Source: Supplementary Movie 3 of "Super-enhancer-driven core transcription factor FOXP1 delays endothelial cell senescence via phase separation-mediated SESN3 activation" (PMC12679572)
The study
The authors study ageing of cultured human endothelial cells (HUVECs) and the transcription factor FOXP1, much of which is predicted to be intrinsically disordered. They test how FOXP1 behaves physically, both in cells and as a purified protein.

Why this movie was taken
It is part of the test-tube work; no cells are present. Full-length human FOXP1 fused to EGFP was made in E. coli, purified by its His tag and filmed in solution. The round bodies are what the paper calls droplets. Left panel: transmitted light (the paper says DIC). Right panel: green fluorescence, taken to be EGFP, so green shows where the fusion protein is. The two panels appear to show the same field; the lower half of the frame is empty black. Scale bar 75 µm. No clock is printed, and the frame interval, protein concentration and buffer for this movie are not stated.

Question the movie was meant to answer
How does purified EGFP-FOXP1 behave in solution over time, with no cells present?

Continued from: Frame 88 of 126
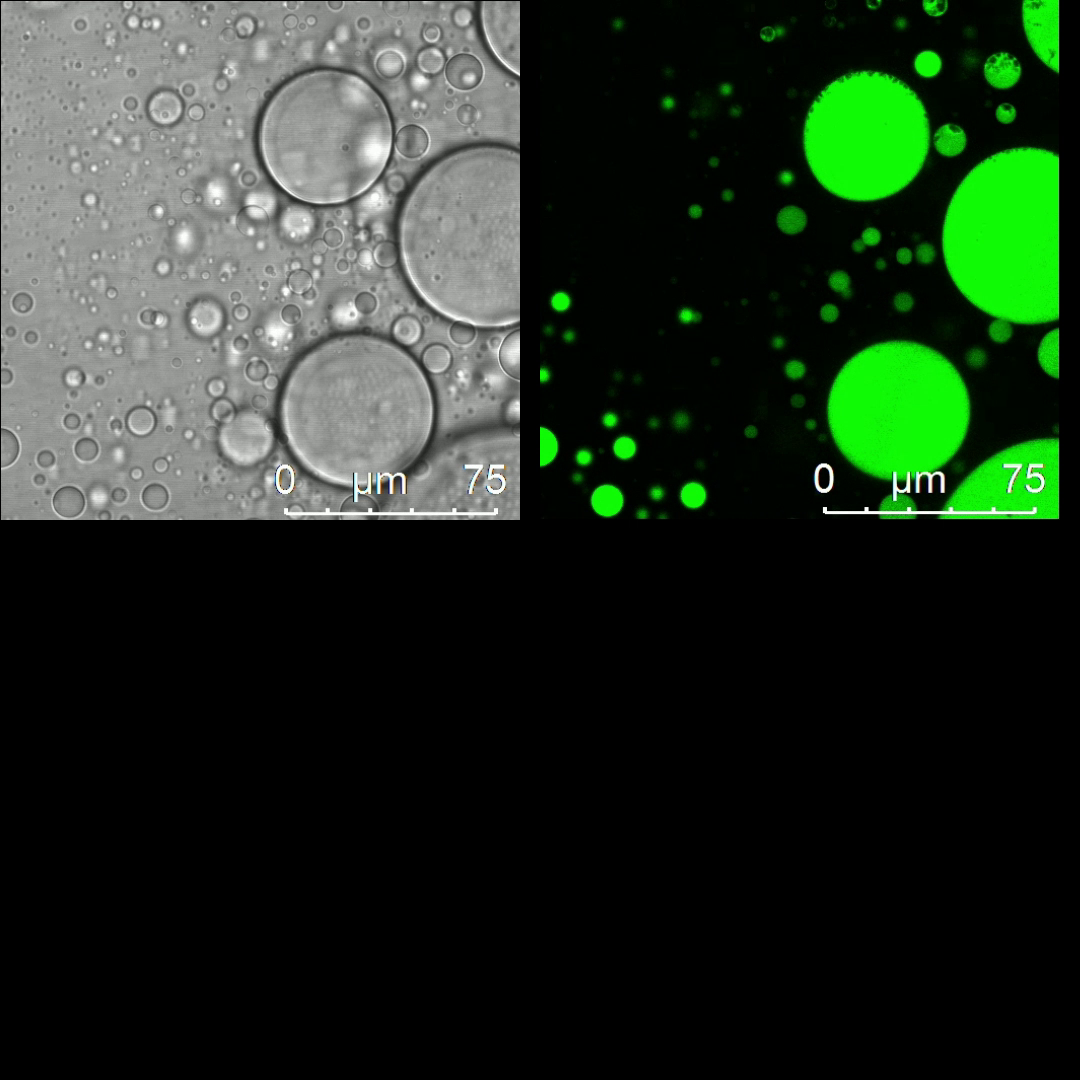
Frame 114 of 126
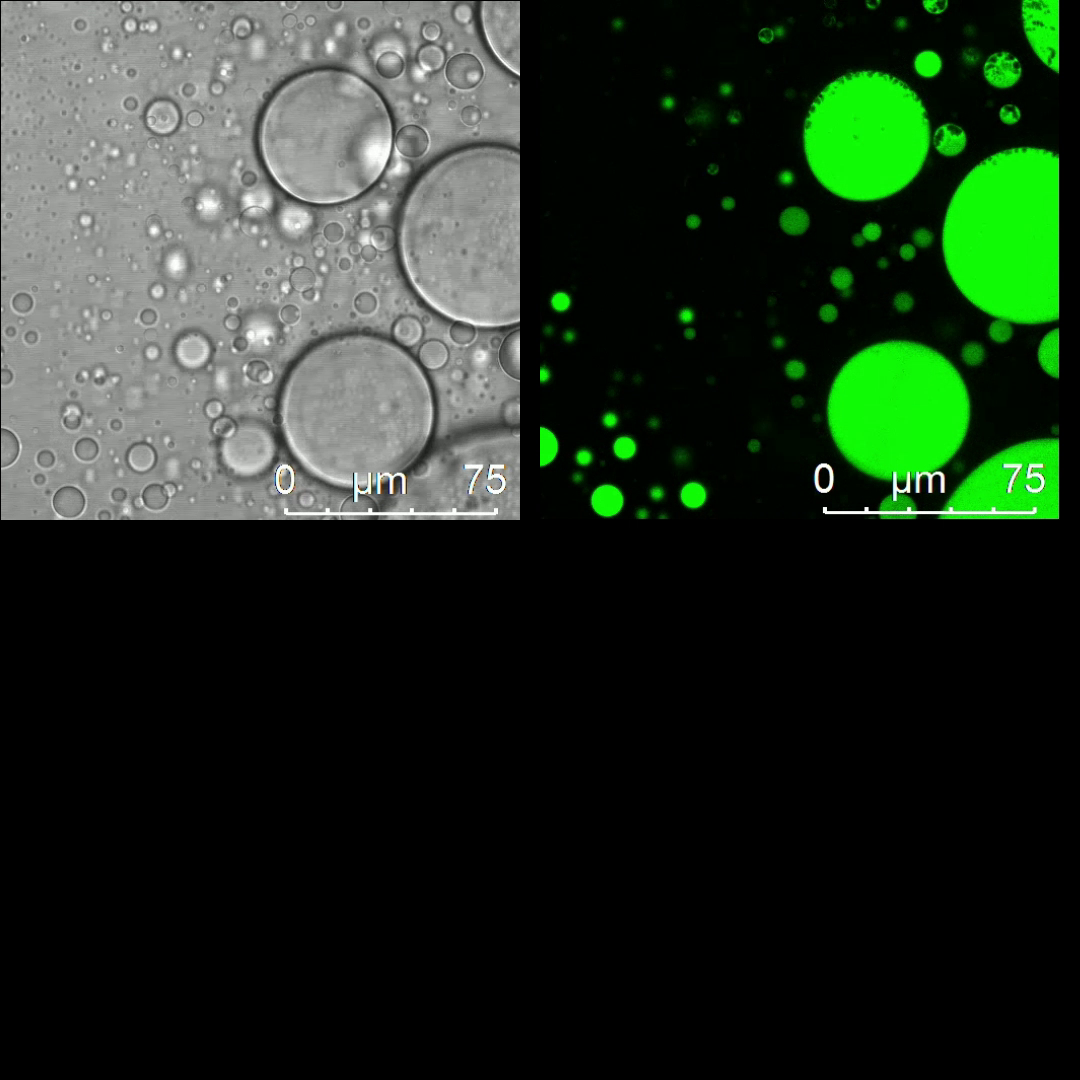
Protein-poor pockets keep growing and merging in the EGFP-FOXP1 droplets near the top of the field. In the small droplet between two large ones, separate dark pockets have joined into broad gaps between strands of EGFP-rich protein, and its pitted neighbours have opened up similarly. The recently fused droplet now has a deeper rim of rounded pockets plus a few isolated dark specks well inside, and the large droplet at the upper corner carries several dark streaks through its interior. Pockets therefore probably form within the dense phase as well as advancing from its edge, or mark patches where protein lifts off the glass. One small pitted droplet has drifted about 2 µm with its enlarging pocket still on the same side, so lifting from a fixed patch of glass would not easily explain that one. The nearly unchanged transmitted-light outlines argue against loss of the whole droplet. The smooth small droplet near the top and the lower droplets still resist pitting.

Meanwhile, a blurred droplet over the lower large one's edge vanishes at the latest image update. It may have fused at another depth or drifted away; the large droplet does not measurably grow.

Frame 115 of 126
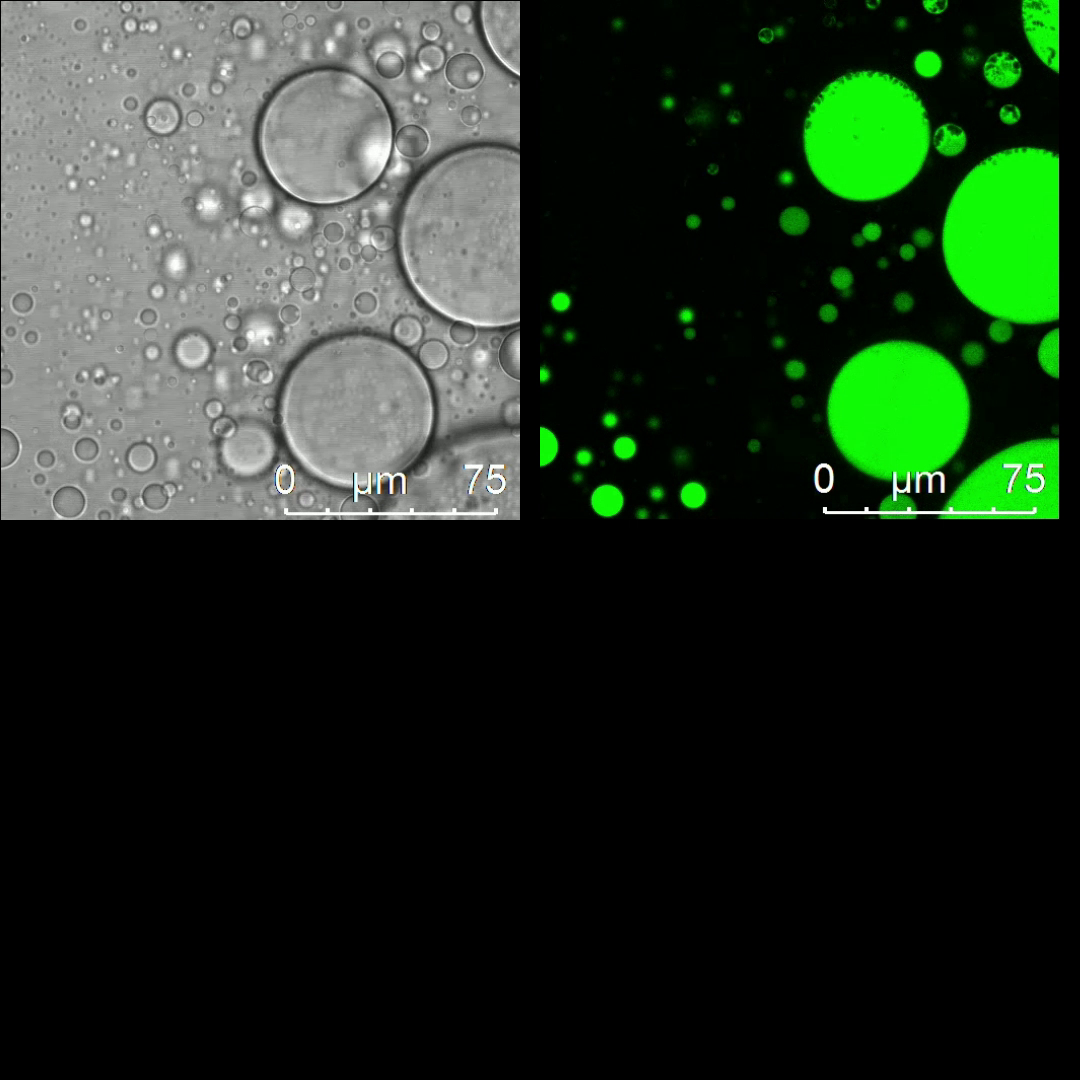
The EGFP-FOXP1 droplets show no visible change over this single-frame step. The pockets along the upper edge of the recently fused droplet, the open gaps in its small pitted neighbour and the smooth lower droplets all look the same, and even the suspended droplets, which buffer flow usually carries, have not moved.

Because every droplet is still at once, this is probably another held image and not a real pause. It therefore cannot show that the pockets have stopped growing or that the protein-rich phase has hardened. Several small droplets still lie close to or against neighbours without merging, including one at the lower edge of the large droplet beside the fused one. With no new time point, this does not tell us whether a buffer film or a difference in depth keeps them apart.

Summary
Purified EGFP-FOXP1 separates into a protein-rich phase and dilute buffer. Weak contacts, probably involving its disordered regions, would hold the dense phase together while surface tension rounds it. Droplets are already present at frame 1, so their formation is not seen. Large droplets stay put, probably settled on the glass, while buffer flow carries suspended ones. A small droplet still touches a large one at frame 13. By frame 26 they have fused into a teardrop, about 48 by 43 µm, and by frame 39 the body is nearly round, so protein flows within it. It then keeps its size and shape, about 45 µm across.

A second process follows. A dark EGFP pocket appears in a small droplet near the top of the field around frame 26. Pockets occur in several small droplets by frame 51. By frame 64 they rim the fused droplet and mark the interior of the large droplet at the upper corner. They reach the fused droplet's large neighbour by frame 88 and merge in small droplets by frame 114. Transmitted-light outlines stay round throughout. The movie shows only ten distinct images, each held for about a dozen frames, so frame numbers give order, not rates.

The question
The movie answers this partly. It clearly shows that EGFP-FOXP1 forms dense droplets without cells, and that at least one pair fuses and relaxes like a viscous liquid (frames 13, 26 and 39). Other mergers are only probable, because some droplets pass at different depths or lie close together without merging. From about frame 51 the dense phase also becomes internally uneven in some droplets (clearest in frames 88 and 115). The movie cannot give viscosity, fusion speed, the threshold concentration or molecular exchange. It has no EGFP-only or mutant control, so it cannot assign the behaviour to FOXP1's disordered regions, nor show that cells do the same.

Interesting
First, protein-poor pockets spread mainly among droplets near the top, along edges and also inside one large droplet. Local salt, pH or evaporation changes could split the dense phase, or protein could detach from the glass; condensates commonly wet and spread on microscope slides (PMC10586374). A small pitted droplet drifts with its pocket, which fits detachment poorly. I am confident the pockets grow, but unsure why. Z-stacks, sealed passivated chambers and controlled buffer exchange would separate these.

Second, small droplets differ in EGFP signal and fate: a bright one near the top stays smooth while dimmer, sharp-edged neighbours become pitted. Droplets at equilibrium should share one dense-phase concentration, so they may differ in composition, age or wetting. Focal depth could explain the brightness, so my confidence is low. Unsaturated z-stacks and FRAP on both types would test it.

Third, one pair touched before fusing, and another small droplet stays against the lower edge of a large one in every image without fusing. A draining buffer film or surface charge may resist merging, which could help separate condensates persist. I am moderately confident of a barrier, though depth overlap could mimic contact in the second pair. Optical tweezers with timed imaging across salt concentrations would measure it.

